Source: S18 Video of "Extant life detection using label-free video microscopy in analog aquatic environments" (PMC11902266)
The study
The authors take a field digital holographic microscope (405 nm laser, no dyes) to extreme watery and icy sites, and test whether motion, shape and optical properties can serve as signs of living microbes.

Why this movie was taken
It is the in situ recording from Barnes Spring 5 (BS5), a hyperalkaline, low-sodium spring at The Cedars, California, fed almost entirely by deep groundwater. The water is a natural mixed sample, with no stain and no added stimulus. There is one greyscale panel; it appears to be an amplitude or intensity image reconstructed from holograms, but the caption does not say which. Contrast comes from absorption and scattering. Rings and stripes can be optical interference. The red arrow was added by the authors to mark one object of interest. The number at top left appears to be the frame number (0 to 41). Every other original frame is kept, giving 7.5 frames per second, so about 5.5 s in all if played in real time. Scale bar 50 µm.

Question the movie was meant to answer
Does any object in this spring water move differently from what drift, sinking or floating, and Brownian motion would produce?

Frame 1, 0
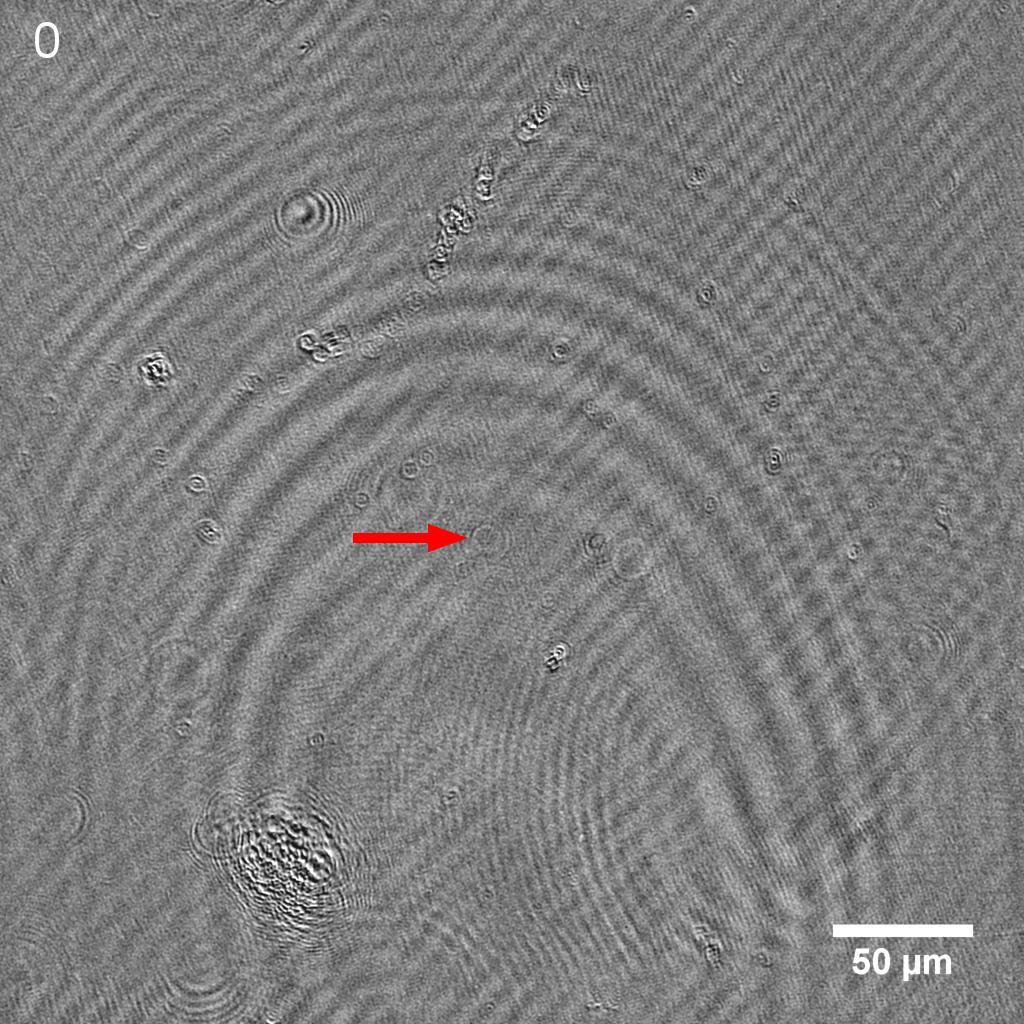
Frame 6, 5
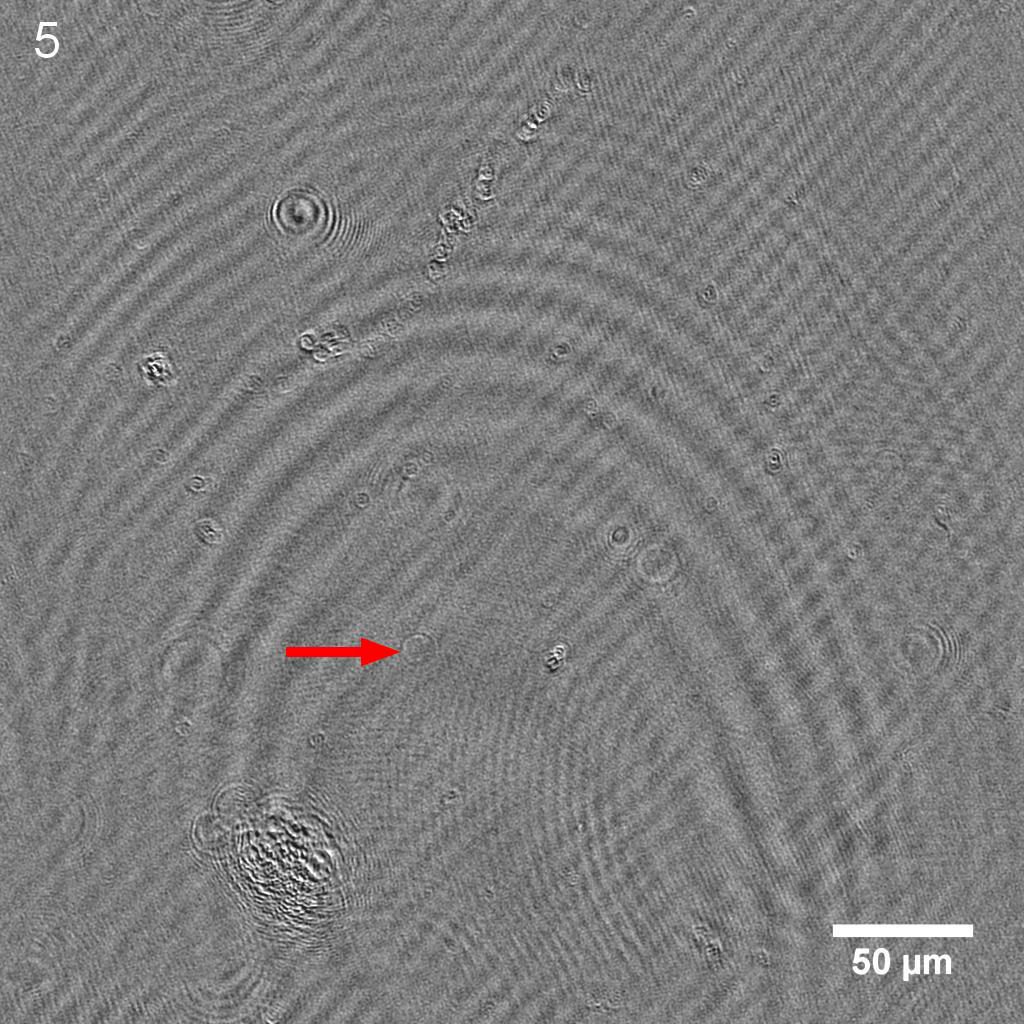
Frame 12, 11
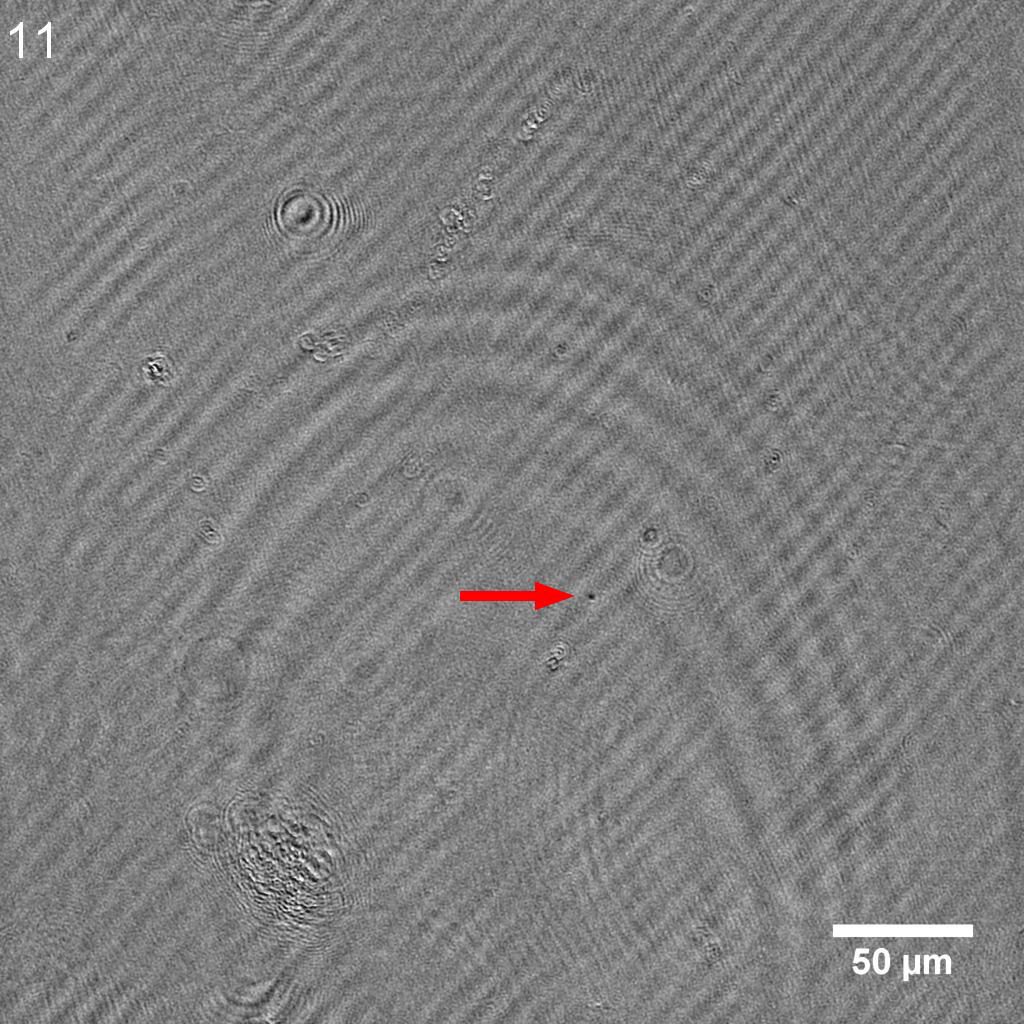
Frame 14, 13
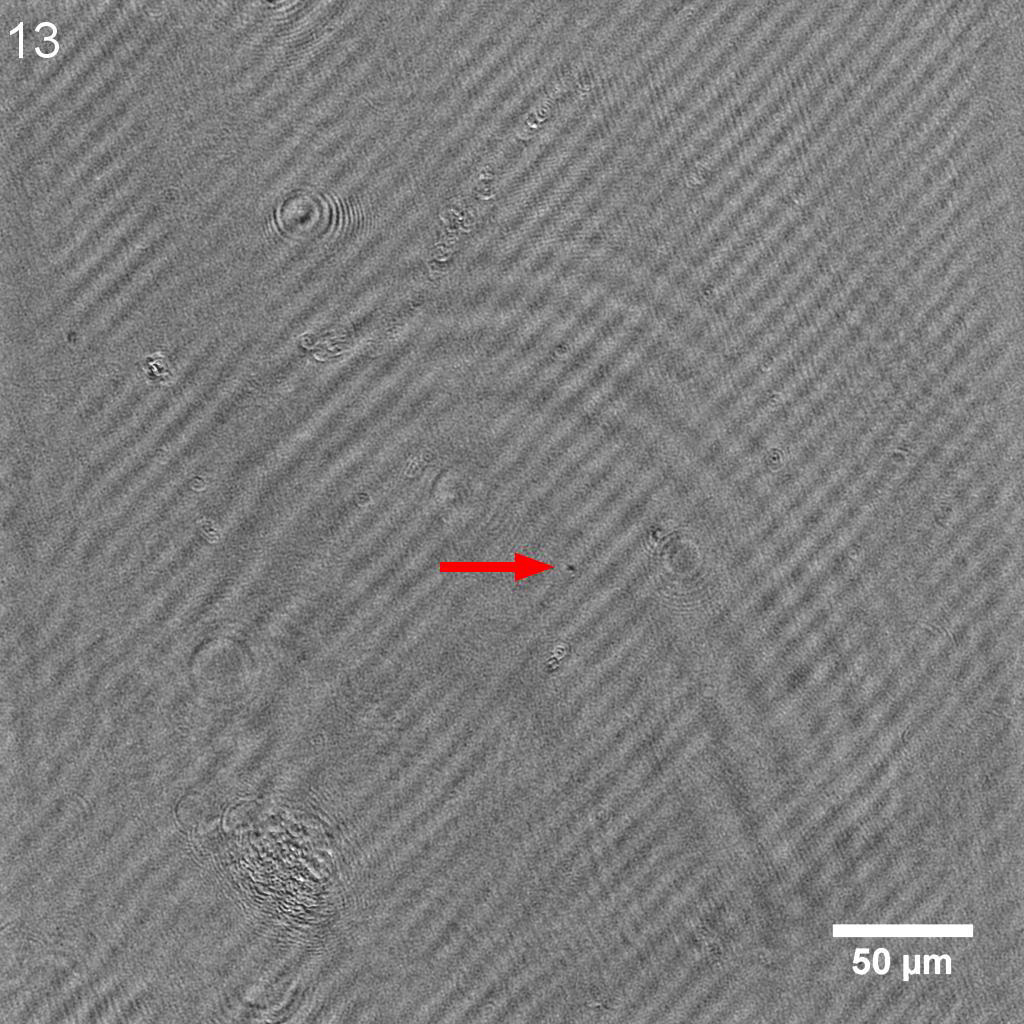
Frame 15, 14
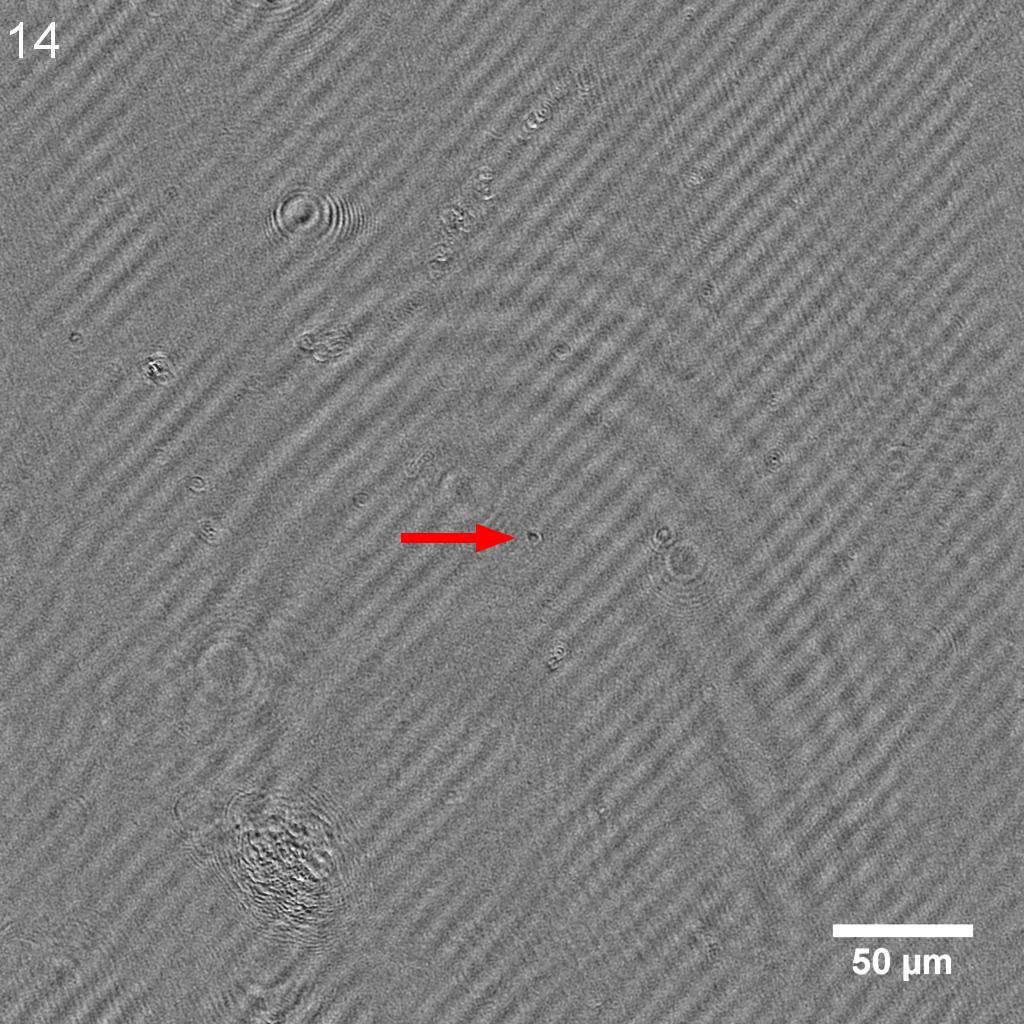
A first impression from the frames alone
A very fast swimmer in water poor in both protons and sodium, back near full speed within about one frame of each reversal. Seen: sideways steps are often 10-18 µm per frame (about 75-140 µm/s if played in real time). The spot near focus is only about 3 µm wide. After the short net steps at clocks 11-12, 15-16 and 20-21, the next step is already about 14-17 µm. Known: common flagellar motors run on protons or sodium, and small swimmers have no useful inertia, so every fast step needs power at that moment. Inference: a speed of probably more than 30 spot-widths per second, kept up through repeated switches, suggests a large usable ion gradient or an unusual coupling ion, or else a tiny flagellate instead of a bacterium. A true pause shorter than one frame cannot be excluded.

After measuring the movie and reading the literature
Spring swimmer's "high speed" rests on uncertain clock
One tiny cell in alkaline spring water really does swim and reverse, moving about 11 µm between frames, but the paper's own plot of the same track implies frames about 1 second apart instead of 0.13 second, so its speed is not known and may be ordinary.

The speed cannot be confirmed, because the one test that would settle it, the raw timestamps, is not available. What is seen is one swimmer in one movie. Crops of all 42 frames show a small spot, or its defocus ring, at the arrow; the first seven and last nine frames are weak. The median step is 11.3 µm, 22 of 41 steps are at least 10 µm, and there are seven sharp turns. Four drifting objects move only about 1.2 µm per frame, so drift and Brownian motion do not explain the path.

The claim of rapid recovery after each reversal holds for three of seven turns, and the third next step is 12.9 µm, below the stated 14-17. Around clock 28 the cell instead slows to 0.5 µm per frame by clocks 33-34. Recovery itself is untested: a cell reversing at constant speed partway through an interval gives the same short-then-long steps.

The main problem is time. With the vertical axis flipped, the path lies on one track of Fig 11C; four of four vertices compared agree within about 5 µm. By eye, that stretch covers about 40 s on the colour bar, while the caption's 7.5 frames per second gives 5.5 s. One gives about 11 µm/s, the other about 85. Four movies could be checked for clock agreement. S18 and S20 conflict; S12 agrees with Fig 7D within 1.4-fold and S13 agrees with its text speed. Two against two is not decisive.

Brownian motion did not settle it. Two passive rings gave 0.12 and 0.18 µm² per frame, and injected rings of known diffusion were recovered well. This fits 0.3-0.5 µm objects at 7.5 frames per second or 2.4-3.6 µm objects at one per second. Against my reading, S13 gives a similar 0.15, and some fixed objects in S18 show false diffusion. I lean only slightly, about 55%, to a longer interval.

The ion-gradient inference is not supported: no ion, motor or cell identity was tested, and speed alone would not identify an ion. The source already plots this track, reports reversals and calls swimming at high pH and low sodium unexplained. Serpentinimonas, with one polar flagellum and best growth at pH 11, comes from the same site, and motors using calcium or magnesium are known. What remains new is the time-base conflict, useful as a caution about the paper's speeds.

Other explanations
(a) Caption right and Fig 11C labelled in frames: about 40-45%. For: explicit caption; 190 units would fit a 30 s record at every other frame; a reviewer complained of frame number used instead of seconds; S12 and S13 agree with their captions. Against: the axis label says seconds; S20 mismatch, although S20 could carry the same labelling error. Even so, 85 µm/s is within the spread of S13's 66 ± 41 µm/s.
(b) Biological near-instant recovery after reversal: not testable. A constant-speed reversal inside one interval gives a short net step then a full one by geometry. Needs faster frames.
(c) Two objects joined into one track: about 5%. One spot is followed in the sharp frames and Fig 11C draws one curve; faint frames are less sure.
(d) Drift, sinking or Brownian motion: excluded for the lateral path, whose steps are about ten times the drift, with reversals.
(e) Tiny flagellate: about 5%; the paper reports only featureless small microbes here.
(f) Unusual coupling ion or large ion gradient: possible, untested; speed does not identify an ion.

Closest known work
Nearest: PMC11902266 (source, passages read). Same track, reversals and puzzle; the caption-versus-figure time conflict is not noted in the passages I read, and that conflict is all that is left as new. 
PMC8513617 (passages read): Serpentinimonas isolated from The Cedars, motile rods 1-3 µm, one polar flagellum, optimum pH 11, medium without NaCl preferred. Same site; no speed in those passages, and no proof that this cell is one. 
PMC4726428 (passages read): Paenibacillus motor using Ca2+/Mg2+, about 20 µm/s at pH 9 in the condition quoted; different organism. 
PMC3457975 (abstract only): Bacillus alcalophilus motor using Na+ and K+. 
PMC12173485 (abstract only): fast run-reverse swimming in marine bacteria.

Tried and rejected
Brownian motion as a decisive clock: rejected, since particle sizes are unknown and some fixed S18 objects show false diffusion. P1 (0.33, or 0.49-0.55 with the second tracker) is not relied on: only 2-6 of 8 injected copies were followed. P4 and P5 gave 0.6-1.2 and are not trusted. S12 diffusion values are discarded: both trackers lost fixed objects. S20: four passive objects gave 0.13-0.21 µm²/frame, which at 15 fps would imply implausibly small objects, but the tracker was not tested by injection there and contrast dipped in some frames, so it is only a hint. S20's place in Fig 12B could not be found. Depth motion was not measured.

